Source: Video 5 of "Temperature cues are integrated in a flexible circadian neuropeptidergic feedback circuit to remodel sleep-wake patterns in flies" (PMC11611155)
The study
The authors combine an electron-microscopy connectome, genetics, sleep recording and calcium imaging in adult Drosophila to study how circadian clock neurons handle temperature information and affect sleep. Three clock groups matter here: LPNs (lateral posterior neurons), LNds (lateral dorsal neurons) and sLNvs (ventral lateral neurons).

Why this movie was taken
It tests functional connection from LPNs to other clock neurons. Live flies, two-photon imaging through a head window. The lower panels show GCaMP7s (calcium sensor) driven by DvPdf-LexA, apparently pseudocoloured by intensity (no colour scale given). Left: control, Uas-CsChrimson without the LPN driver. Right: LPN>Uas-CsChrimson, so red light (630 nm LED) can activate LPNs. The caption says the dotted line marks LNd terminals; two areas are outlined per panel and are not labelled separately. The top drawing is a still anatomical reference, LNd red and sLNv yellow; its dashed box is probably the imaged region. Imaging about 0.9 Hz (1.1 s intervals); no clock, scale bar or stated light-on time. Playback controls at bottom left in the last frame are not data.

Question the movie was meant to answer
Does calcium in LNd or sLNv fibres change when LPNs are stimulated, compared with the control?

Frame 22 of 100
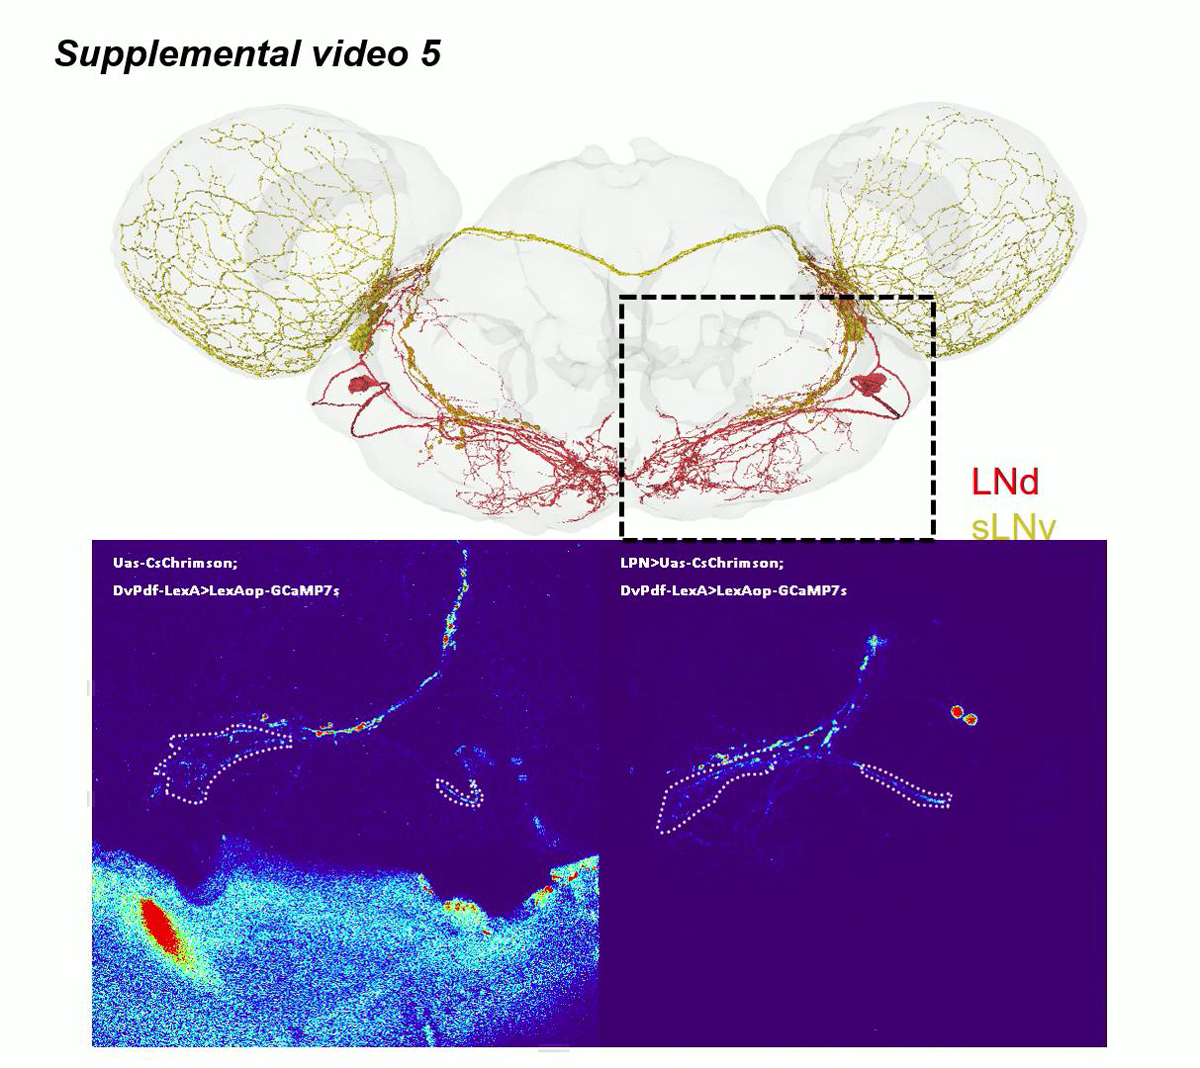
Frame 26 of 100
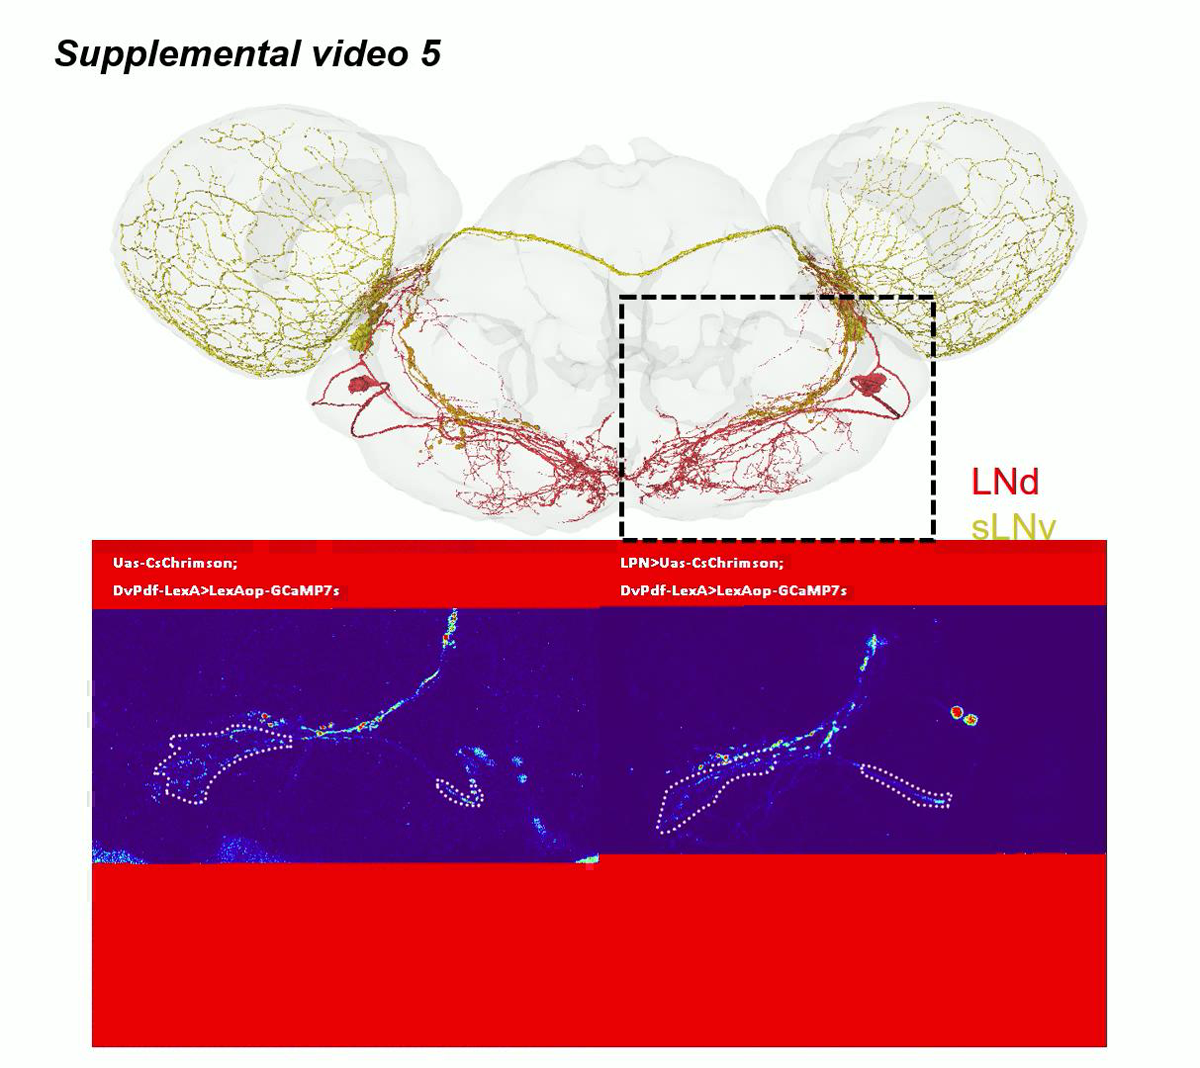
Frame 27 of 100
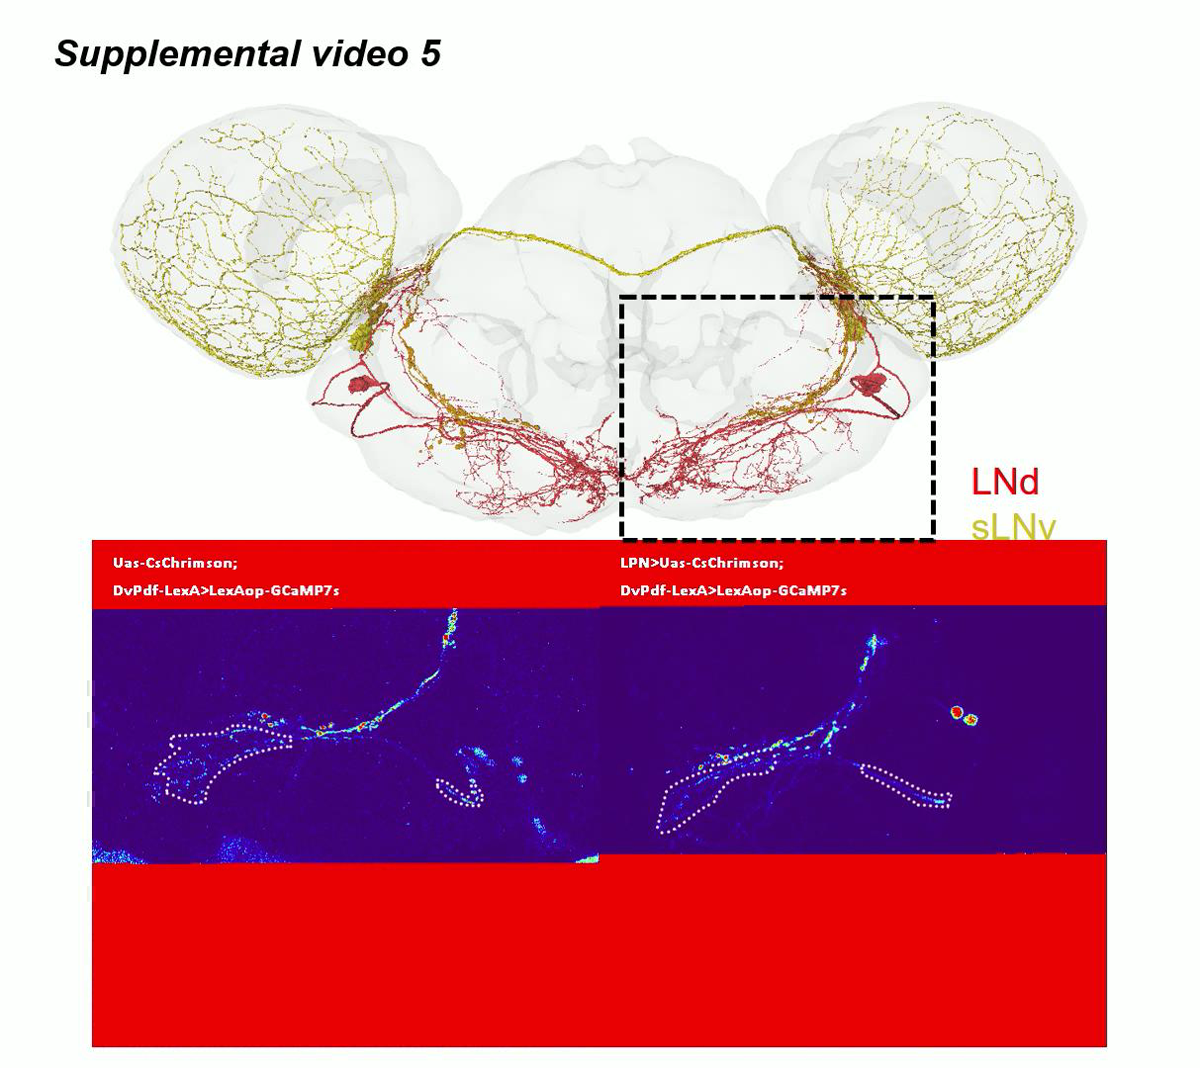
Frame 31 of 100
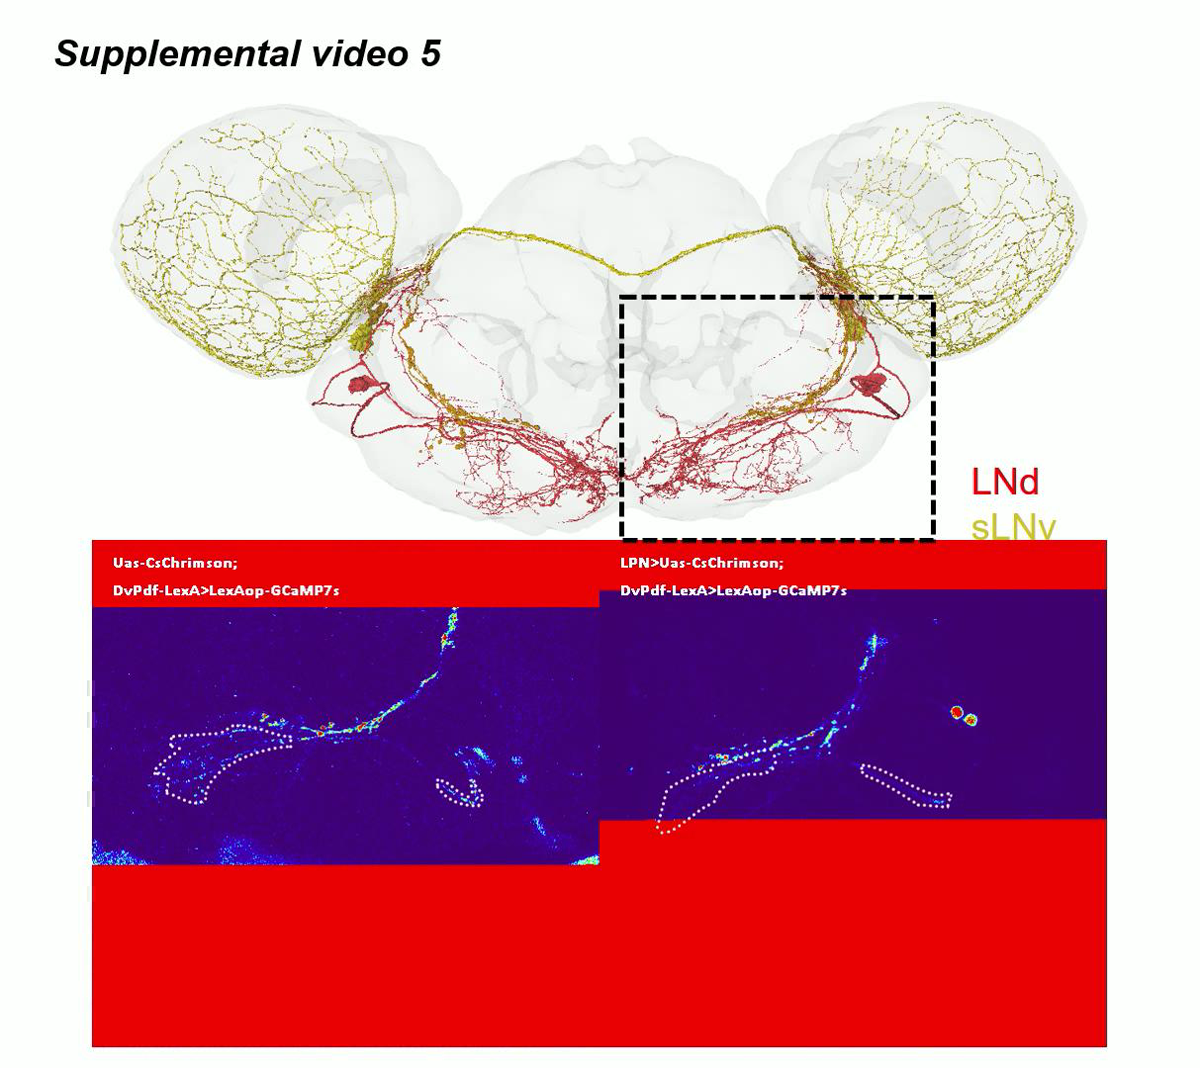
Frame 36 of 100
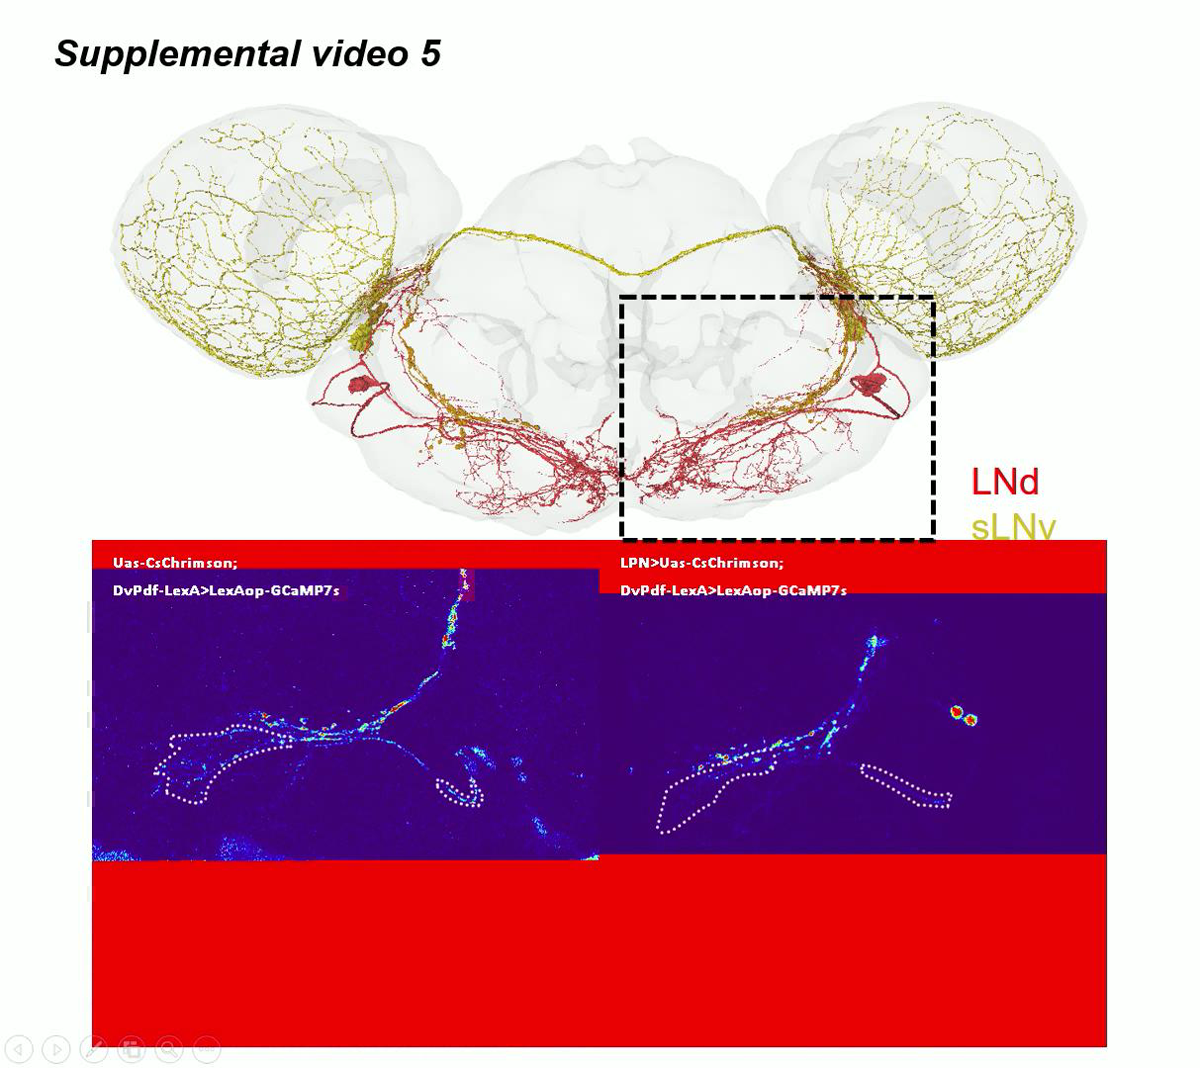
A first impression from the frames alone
LPN drive reversibly lowers calcium in LNd terminals while the main bundle stays flat. Seen: GCaMP7s in the LNd outlines is near baseline in the first light scan. By frame 31 it falls to about half in the medial arbor and about 40% in the lateral neurite. It stays low through the light and returns from frame 55 onward. The bundle, in the same plane, stays within about 10%. The control's medial arbor shows no matching fall and return. Inference: LPN output functionally inhibits LNds, or removes a tonic excitatory drive to them, but not detectably the fibres that fill the main bundle (probably including sLNv). A signal that can be halved also implies that LNd terminals carry tonic calcium at rest. One fly per genotype is shown.

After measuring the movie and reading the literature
Sleep-promoting clock neurons quiet evening clock neuron fibres
In one fly, switching on the LPN clock neurons with red light made the calcium signal in fibres outlined as LNd (evening clock) neurons fall to about half and then recover, while neighbouring fibres and one control fly did not do this; the paper itself reports and plots the effect.

The movie asks whether switching on LPN clock neurons changes calcium in LNd or sLNv fibres. It shows one fly per genotype, and its 100 frames hold only 21 distinct scans. I measured one frame per scan.

In the LPN>CsChrimson fly the first light scan is near baseline. From frame 31 the outlined medial arbor falls to 0.52-0.59 and the lateral neurite to 0.41-0.62. Both stay low one scan after the red bands vanish, are partly recovered by frame 55 and nearly so by frame 60. Cut into small tiles, 40 of 40 pieces of the tree fall by more than a quarter, against 0 of 19 bundle pieces and 0 of 49 control pieces. These are pieces of one fly each, not independent animals.

Simple artefacts fail. Bundle pixels as dim as the LNd pixels hold at 1.00-1.08 while LNd pixels drop to 0.42-0.58, so neither detector gain nor a display threshold explains it. The LPN fly shifts by at most 0.2 pixel. A map shows one contiguous tree going down, including branches nobody outlined, beside a flat bundle.

Some measurements weaken it. LNd regions dip to 0.82 at rest once. The control fly moves up to 1.8 pixels and its lateral fibre swings by half, so it is a poor comparator there. Colour had to be converted to intensity with an imperfect palette. My check in S2 and S6 failed its positive control and is not used.

The best reading is the first reader's: LPN drive inhibits LNds, and LNd fibres have calcium to lose. The fall is seen; the cause is not. Direct action, an indirect path and withdrawn excitation remain open, and cell identity rests on the authors' outlines.

None of this is new. The paper states that LPN activation decreases LNd fibre calcium with little effect on sLNv fibres. Fig 4D and E plot it: about -0.26 against nearly flat sLNv and control, with the same slow recovery. Fig 7 builds it into the model. The example fly is stronger than the average. Two details deserve a note: the Fig 4D,E legend says 'increases LNd activity', contrary to its own plot, and Fig 4E marks the small sLNv change (about -0.05) as different from control, so 'little effect' is fairer than none. AstC as the messenger rests on receptor expression and behaviour.

A leftover, two cell bodies that do not dim, is only a lead.

Verdict: real and well supported, and a headline result of the source paper.

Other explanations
(1) Light or detector artefact (gain loss after saturating light, display threshold): about 2%. For: light saturates part of each scan. Against: brightness-matched bundle pixels 1.00-1.08, flat background, 0 of 49 control tiles fall, and the fall outlasts the red bands. (2) Focus shift or movement: about 3%. For: LNd regions co-fluctuate 10-18% at rest, and the moving control fly shows large swings in its connecting fibre. Against: shift at most 0.2 px, steady bundle, light-locked depression, group data; in-plane registration cannot fully exclude a depth shift. (3) Bleaching: below 1%; signal recovers to 1.0-1.2. (4) Indirect route, or withdrawal of tonic excitation: not excluded, perhaps 35% as a contributor; S6 Fig shows few LPN-LNd synapses, onto 6 of 12 LNds. This changes mechanism, not observation. (5) Optic-lobe cells also labelled by LPN-spGal4: 5-10%. (6) Visual response to red light: unlikely, driverless control flat in the medial arbor and in Fig 4D.

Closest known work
Nearest: PMC11611155 (opened; source paper), identical result with group data; nothing of the claim is left as new. PMC12084497 (opened): cites it as confirming functional LPN-LNd connectivity; no such imaging in the passages read. PMC11621569 (opened in part): clock connectome, AstC in LPNs, and a warning that trans-Tango gave false signals in two LNds. PMC6960142 (opened): review describing Guo et al. 2016, DN1p inhibition of evening cells through glutamate, and doubting it; different presynaptic cell; also cites Diaz et al. 2019 by title (AstC/AstC-R2). Those originals (PMC5247284, PMC6325008) are not in the open collection, so their contents are untested. PMC8184744 (opened): DTk neuron activation lowers DN1p calcium, the same kind of experiment in another pair.

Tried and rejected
Detector or threshold artefact by brightness-matched pixels and tiles: rejected. In-plane drift: rejected for the LPN fly; the control does move. Bleaching: rejected by recovery. Repeated frames: present, so scans were counted. Late overshoot to 1.1-1.25: small, near baseline scatter, slight in Fig 4D too, not claimed as rebound. Cell-body flatness: inconclusive. S2 and S6 as light controls: coordinates first wrong, then no reported rise recovered, discarded. Palette decoding fits poorly, so depths are approximate; a second colour measure agrees.

